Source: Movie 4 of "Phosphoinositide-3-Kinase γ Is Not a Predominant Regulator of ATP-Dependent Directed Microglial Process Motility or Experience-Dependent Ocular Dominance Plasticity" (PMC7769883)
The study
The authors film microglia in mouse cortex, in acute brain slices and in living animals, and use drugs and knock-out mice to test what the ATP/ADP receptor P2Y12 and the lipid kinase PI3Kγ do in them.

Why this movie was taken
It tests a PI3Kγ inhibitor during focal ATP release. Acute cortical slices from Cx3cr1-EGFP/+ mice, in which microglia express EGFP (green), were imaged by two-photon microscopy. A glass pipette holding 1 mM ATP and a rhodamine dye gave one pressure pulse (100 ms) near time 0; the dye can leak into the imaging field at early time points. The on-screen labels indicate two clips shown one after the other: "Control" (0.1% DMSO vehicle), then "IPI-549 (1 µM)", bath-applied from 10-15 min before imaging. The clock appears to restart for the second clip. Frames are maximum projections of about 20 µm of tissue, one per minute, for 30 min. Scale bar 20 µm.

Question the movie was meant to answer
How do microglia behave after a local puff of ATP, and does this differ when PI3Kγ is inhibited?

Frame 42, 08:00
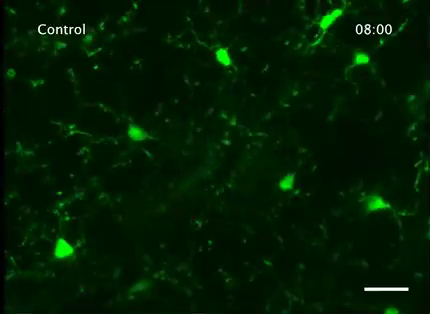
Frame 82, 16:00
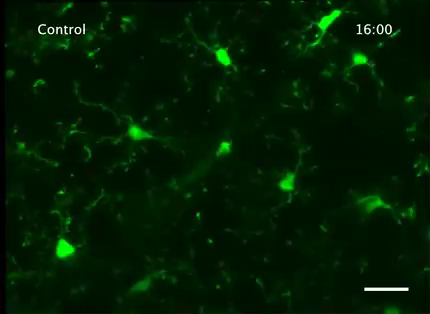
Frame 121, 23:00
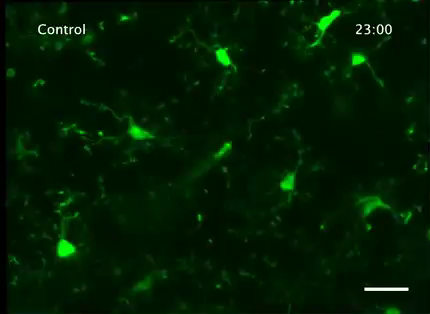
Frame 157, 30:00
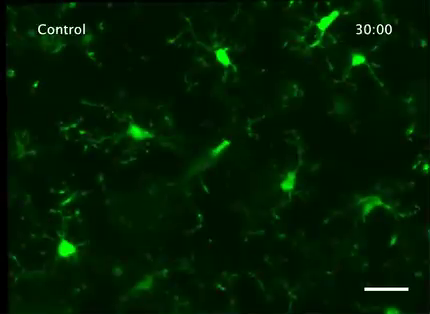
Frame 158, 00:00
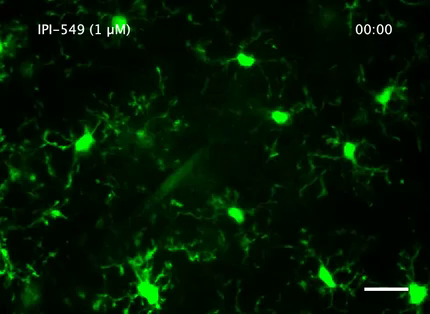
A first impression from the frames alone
The last ring-to-spot closure takes about as long in both clips; the inhibitor clip differs in when closure starts. Seen: the control's loose broken ring at 8 min is a compact spot by 10 min. In IPI-549 the hazy ring or cluster at 21 min is a bright spot by 23 min and about 5-6 µm across by 24-25 min. The closing step therefore lasts about 2-3 min in both, although it begins about 13 min later with the inhibitor. Inference: PI3Kγ may affect the slow approach or the trigger for closure, and the closure itself may be largely PI3Kγ-independent. A single time-to-focus value would hide this. There is only one clip per condition, and the study's control times vary widely.

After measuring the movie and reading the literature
Late but not clearly slower closure: undecided
With the enzyme PI3Kγ blocked or missing, brain immune cells in two film clips closed in on an ATP puff later than in five control clips, but whether the last closing step runs at normal speed depends on how it is measured.

Two things count against a firm answer. There is one IPI-549 puff clip, with no dose or depth calibration, so the replicate test cannot be run. And different measures of the last closing step disagree.

After an ATP puff, microglia send processes to the pipette tip. The first reader saw a ring become a spot in 2-3 minutes both in vehicle and with the PI3Kγ inhibitor, 13 minutes later with the drug, and proposed that closure itself may be largely independent of PI3Kγ.

The events are there: ring at 8 and spot at 10 min in control, hazy ball at 21 and spot at 23 min with IPI-549. The two intervals did not start at the same ring size (12.5 against 5.5 µm by ring peak). Matched by radius, the ring peak, the 25%-signal radius and tip brightness make IPI closure slower (for example 1.9 against 6.9 min from 12 to 6 µm). The 50%-signal radius does not separate the clips. A sector-by-sector front, similar to a published method, makes IPI closure if anything faster (1.5 against 0.8 min). Against all five control clips the IPI duration is inside or beside the range on each of these measures that could be compared. The movie's own control is among the fastest.

The quick end is ordinary: it occurs in 5 of 5 controls and with forskolin. It is absent by eye in 4 of 4 clips with wortmannin, elinogrel, P2Y12 loss or cytochalasin D. What stands out is lateness. The front reaches 12 µm at 19.8 min with IPI and 20.8 min in the PI3Kγ knock-out, later than 5 of 5 controls (6.8-15.3 min). Tip brightness agrees; the 25% radius does not for the knock-out. Knock-out closure is ordinary by sector front but slowest by tip brightness.

The paper reports lower early velocity and unchanged maximum convergence with IPI-549. Its mean convergence curves overlap (Fig. 4J), so the long delay may belong to this pair of slices; in the knock-out the mean curve does rise more slowly (Fig. 4N). In both late clips the front also seems to start further out (about 29 µm), a simple rival. A P2Y13 study found just this: later arrival, unchanged speed, longer way to go.

Seen: late arrival in 2 of 2 PI3Kγ-deficient clips. Untested: its cause, a trigger for closure, and whether closure needs PI3Kγ. The proposed split between approach and closure is possible but not shown.

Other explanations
(1) Closure slows along with approach (one common slowing; this would refute the finding). For: ring peak, 25% radius, central rise in the Movie 4 pair; KO central rise. Ring-peak 20 to 15 µm 2.1 v 8.6 min (weak: somata and a track jump). Against: 50% radius, sector front; sector close/approach ratio 0.3 [0.2,0.8] in IPI, 0.8 [0.4,1.1] in its control. About 0.35.
(2) Closure is PI3Kγ-independent, only its start is delayed (first reader). For: sector front, 50% radius, IPI inside the control range. Against: the three measures above, KO central rise and 25% radius. About 0.2.
(3) Slice variation in tip depth, dose or starting distance. For: control half-times 9.5-19.4 min; Fig. 4J; front at 3 min about 29 µm in both IPI and KO, 21-26 µm in the four 1-min controls (29 µm at 4 min in Movie 3), so processes may simply have had further to go. Against: lower 2-10 min velocity in IPI and KO (Fig. 4I, M). About 0.5 for the delay.
(4) Measurement: haze crossing a threshold makes the sector front jump; a thick ring makes ring-peak and 25% radius lag. Either can create or hide a difference. Saturation, pipette glow and somata add error. About 0.6 that this explains the disagreement.

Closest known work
PMC6916289 (opened, passages; nearest): P2Y13 KO in hippocampal slices, ADP pipette and laser lesion, front tracked in circles and sectors; time to 1/e 46% longer at the pipette with unchanged process speed, explained by shorter processes starting further away. Same: arrival delayed without slower fronts. Left as possibly new: PI3Kγ, and the last 12 µm taken separately; here unproven.
PMC7769883 (source, opened): same clip and groups, velocity lower, maximum convergence kept; no closure phase.
PMC4647842 (opened, passages): LRRK2 G2019S microglia isolate laser lesions later with slower processes; no phase split.
PMC10929239 came up in search, not opened. Wu et al. 2007 known only through the source's citation.

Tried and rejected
First conclusion, that closure is slower with IPI at matched radius, was withdrawn after an independent sector-front measure gave the opposite sign and after comparison with all five controls. First kymograph of the KO locked on the pipette; centre fixed. Ring-peak tracking jumps in Movies 3, 5 and KO and starts too near in Movie 11, so it is used only for the Movie 4 pair. The 50% radius lags the visible spot in the dim control. KO 25% radius: 12 to 6 µm defined in 4 of 18 settings. Sector front used 5 centres x 3 thresholds; P2Y12 KO served as negative control. No plateau fit: one IPI clip cannot support it.

